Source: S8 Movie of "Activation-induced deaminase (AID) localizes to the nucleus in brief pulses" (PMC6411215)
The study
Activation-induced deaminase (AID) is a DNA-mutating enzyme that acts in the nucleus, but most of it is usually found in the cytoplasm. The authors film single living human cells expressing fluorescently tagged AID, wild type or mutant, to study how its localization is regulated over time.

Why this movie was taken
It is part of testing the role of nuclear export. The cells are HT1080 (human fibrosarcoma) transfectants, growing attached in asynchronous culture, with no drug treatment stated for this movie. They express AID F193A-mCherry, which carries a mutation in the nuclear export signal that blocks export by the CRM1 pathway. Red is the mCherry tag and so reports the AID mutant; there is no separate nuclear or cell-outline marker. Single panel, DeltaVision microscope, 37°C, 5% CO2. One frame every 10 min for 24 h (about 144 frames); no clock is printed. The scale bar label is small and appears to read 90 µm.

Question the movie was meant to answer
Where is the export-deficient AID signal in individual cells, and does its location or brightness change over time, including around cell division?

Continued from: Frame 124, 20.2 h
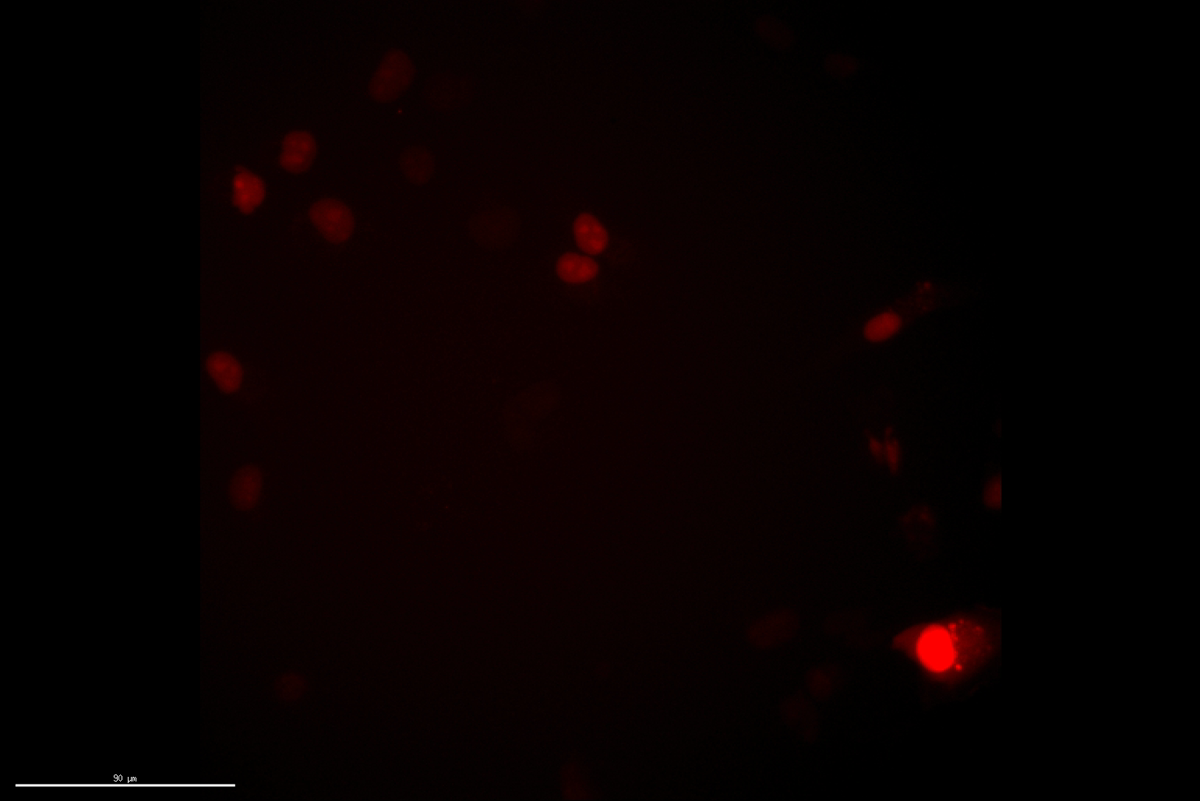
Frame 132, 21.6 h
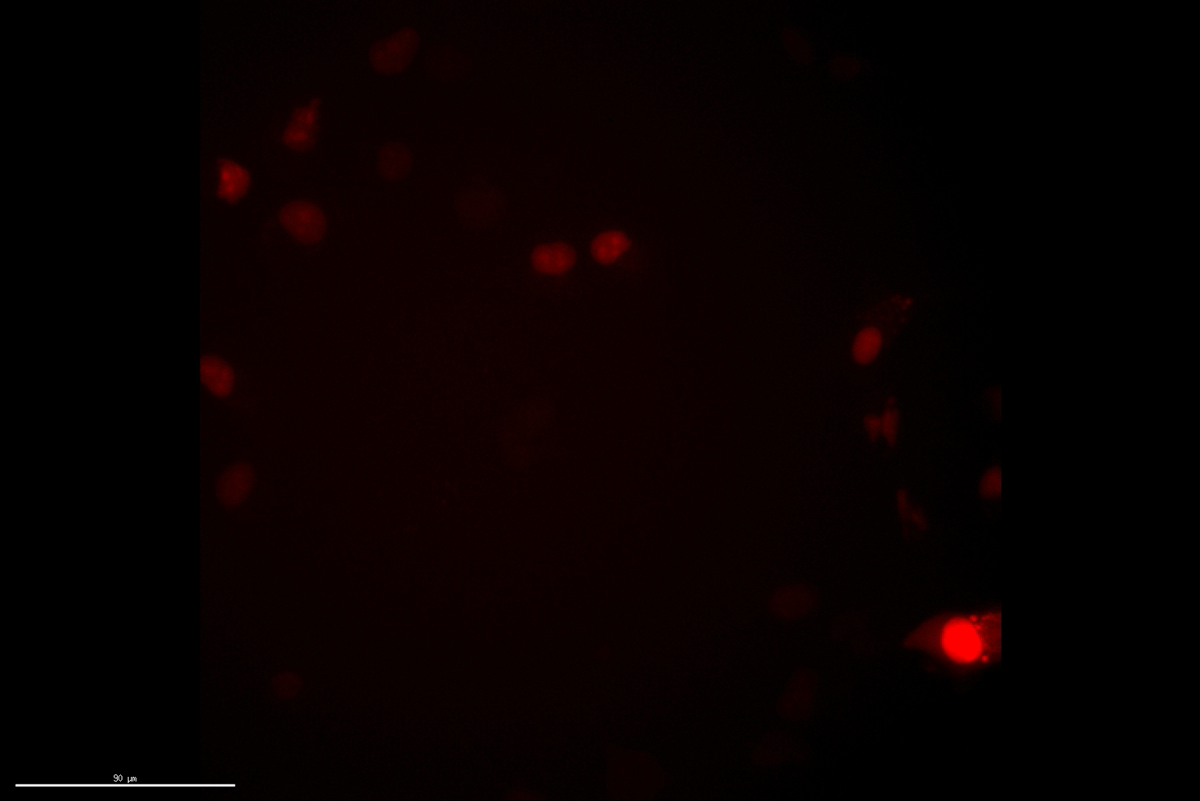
AID F193A-mCherry leaks briefly from another interphase nucleus, this time the sister of the daughter that leaked near 14.5 h. In the upper group, this oval nucleus is sharp at 21.1 h. At 21.3 h its peak signal drops by about a third and a faint AID halo spreads around it; by 21.5–21.6 h most signal is back, in a nucleus that now carries a pointed projection. Its neighbours stay unchanged, so focus is an unlikely cause. Squeezing or herniation that opened the envelope, then quick sealing and re-import, would fit. I see no clear new division.

The multilobed pair remains two separate units about 35 µm apart. One sister keeps a notched, butterfly-like nucleus while the other narrows from an open ring-like cluster into a thin V. Both still hold AID over four hours after they appeared, which favours misshapen nuclei over progressive breakup.

The nearby paired nuclei reopen their gap from about 15 to 24 µm, so their earlier approach was transient movement. The very dim daughters below the brightest cell separate and look larger. The brightest cell stretches a trailing process as its nucleus advances about 10 µm with the perinuclear bodies.

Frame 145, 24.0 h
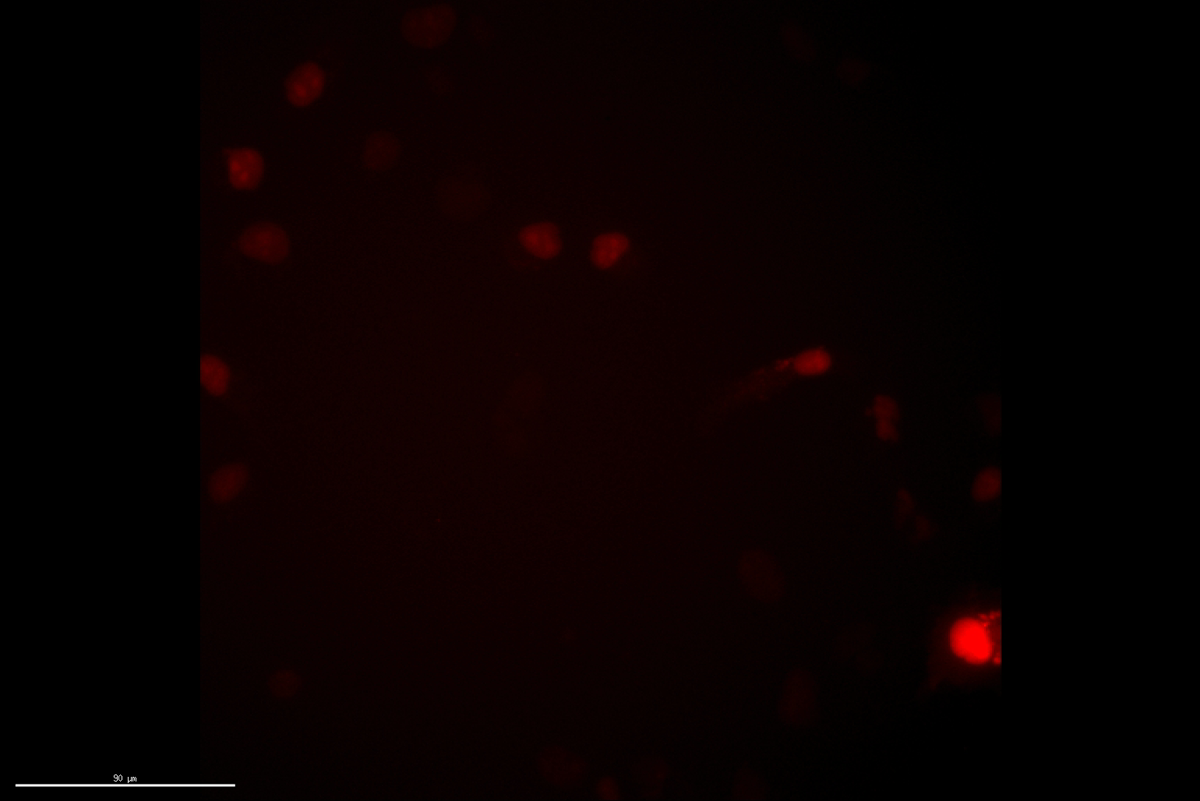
AID F193A-mCherry stays nuclear in most cells to the end while the migrating cell reverses direction. Its grainy cytoplasm lies on one side of the nucleus at 21.6 h. A faint process appears on the opposite side by 22.9 h and reaches about 40 µm by 23.6 h. The nucleus then turns in line with it and moves about 17 µm toward it, and the grains end up at the base of the process. Perinuclear organelles repositioning behind a new front could explain this, though the grains' identity is unknown.

A very dim cell in the upper group divides. Its nucleus disperses at 22.9 h, AID fills a faint, broad body, two parts are visible at 23.6 h and two small nuclei by 24.0 h. It is probably one of the daughters born near 0.4 h, which would make its cell cycle about 22 h.

The angular upper nucleus smooths into an oval by about 23.3 h, supporting reversible squeezing. The butterfly-like nucleus becomes more compact but still notched. In its V-shaped sister one lobe blurs at 23.5 h and partly regains AID, a possible leak. The brightest cell withdraws its process and its nucleus becomes indented again.

Across the day, the clearest AID redistribution accompanied mitosis and was reversed as nuclei re-formed; between mitoses, its location was stable apart from rare brief leaks.

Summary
AID enters nuclei through pores and normally returns through CRM1. With F193A blocking that return, import keeps AID-mCherry mainly nuclear in these HT1080 cells from 0.0 to 24.0 h, while they crawl and their nuclei bend, lobe and recover. Mitosis is the main exception. In the cell dividing from 3.8 h, AID fills the rounded cell, is shared between daughters by 4.4 h and is compactly nuclear by 5.1 h. Nine more cells repeat this between 0.0 and 24.0 h, usually splitting 0.5–0.9 h after the nuclear edge dissolves and recapturing AID about 10–40 minutes later; another divides partly out of view. This fits envelope breakdown, mixing and renewed import. One further cell stays in mitosis for about 2.4 h (11.8–14.2 h) and yields two multilobed nuclei. Some interphase nuclei also leak AID briefly and regain it.

One lower-edge cell blebs, swells and loses about 84% of its AID within one frame (7.1–7.3 h), almost certainly by dying.

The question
The movie answers location clearly: export-deficient AID is predominantly nuclear between divisions, as at 0.0, 9.5 and 24.0 h, and spreads through the cell briefly at mitosis (for example 3.8–5.1 and 12.0–14.0 h). Leaving the nucleus at mitosis therefore does not require this export signal. In the companion wild-type movie, mitosis also mixes AID, but daughter nuclei re-form darker than the cytoplasm; the steady state between divisions is what differs. A second F193A movie shows the same nuclear pattern and mitotic release.

It answers brightness only partly. Two undivided, well-tracked cells fade by 60–65% over the day, as bleaching or turnover would produce. Others rise, but I saw no reproducible interphase change tied to cell-cycle stage. Earlier work found nuclear AID degraded more slowly in G1 than in S or G2-M, and lower total signal with F193A [PMC4565580]. Saturation, flattening and uneven illumination limit measurement, and there is no nuclear or cell-cycle marker.

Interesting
1. AID levels diverge between sisters. The two dim daughters born near 0.4 h match until about 3.3 h, but by 6.7 h one is about three times brighter than the other and remains so for hours. The bright cell with perinuclear bodies also gains at least 60% between 6.4 and 12.5 h. Bleaching cannot explain opposite trends side by side, so synthesis or degradation must differ. Moderate confidence; cell shape contributes. Test with unsaturated volume imaging, a stable nuclear reference and proteasome inhibition.

2. Interphase nuclei leak and recover. Both daughters of one cell do so, one at 14.5 h and its sister at 21.3 h; the bright cell's nuclear share falls from about two thirds to under half at 6.4 h with no change in total; and a multilobed nucleus empties and refills around 17.3 h. Because F193A cannot be exported by CRM1, it may report envelope rupture and repair unusually cleanly. Moderate confidence at this frame interval. Test with an NLS reporter, cGAS or BAF, faster imaging and confinement.

3. The cell delayed in mitosis makes two multilobed daughters (14.2–20.2 h), probably through faulty chromosome segregation, and one of them leaks. Micronuclei with ruptured envelopes suffer DNA damage in other work [PMC8605325]; nuclear AID could add to it, but one case shows no causation. Moderate confidence in the faulty division, low in any role for AID. Test with H2B and lamin markers, comparing error rates with catalytically dead F193A and untransfected cells.

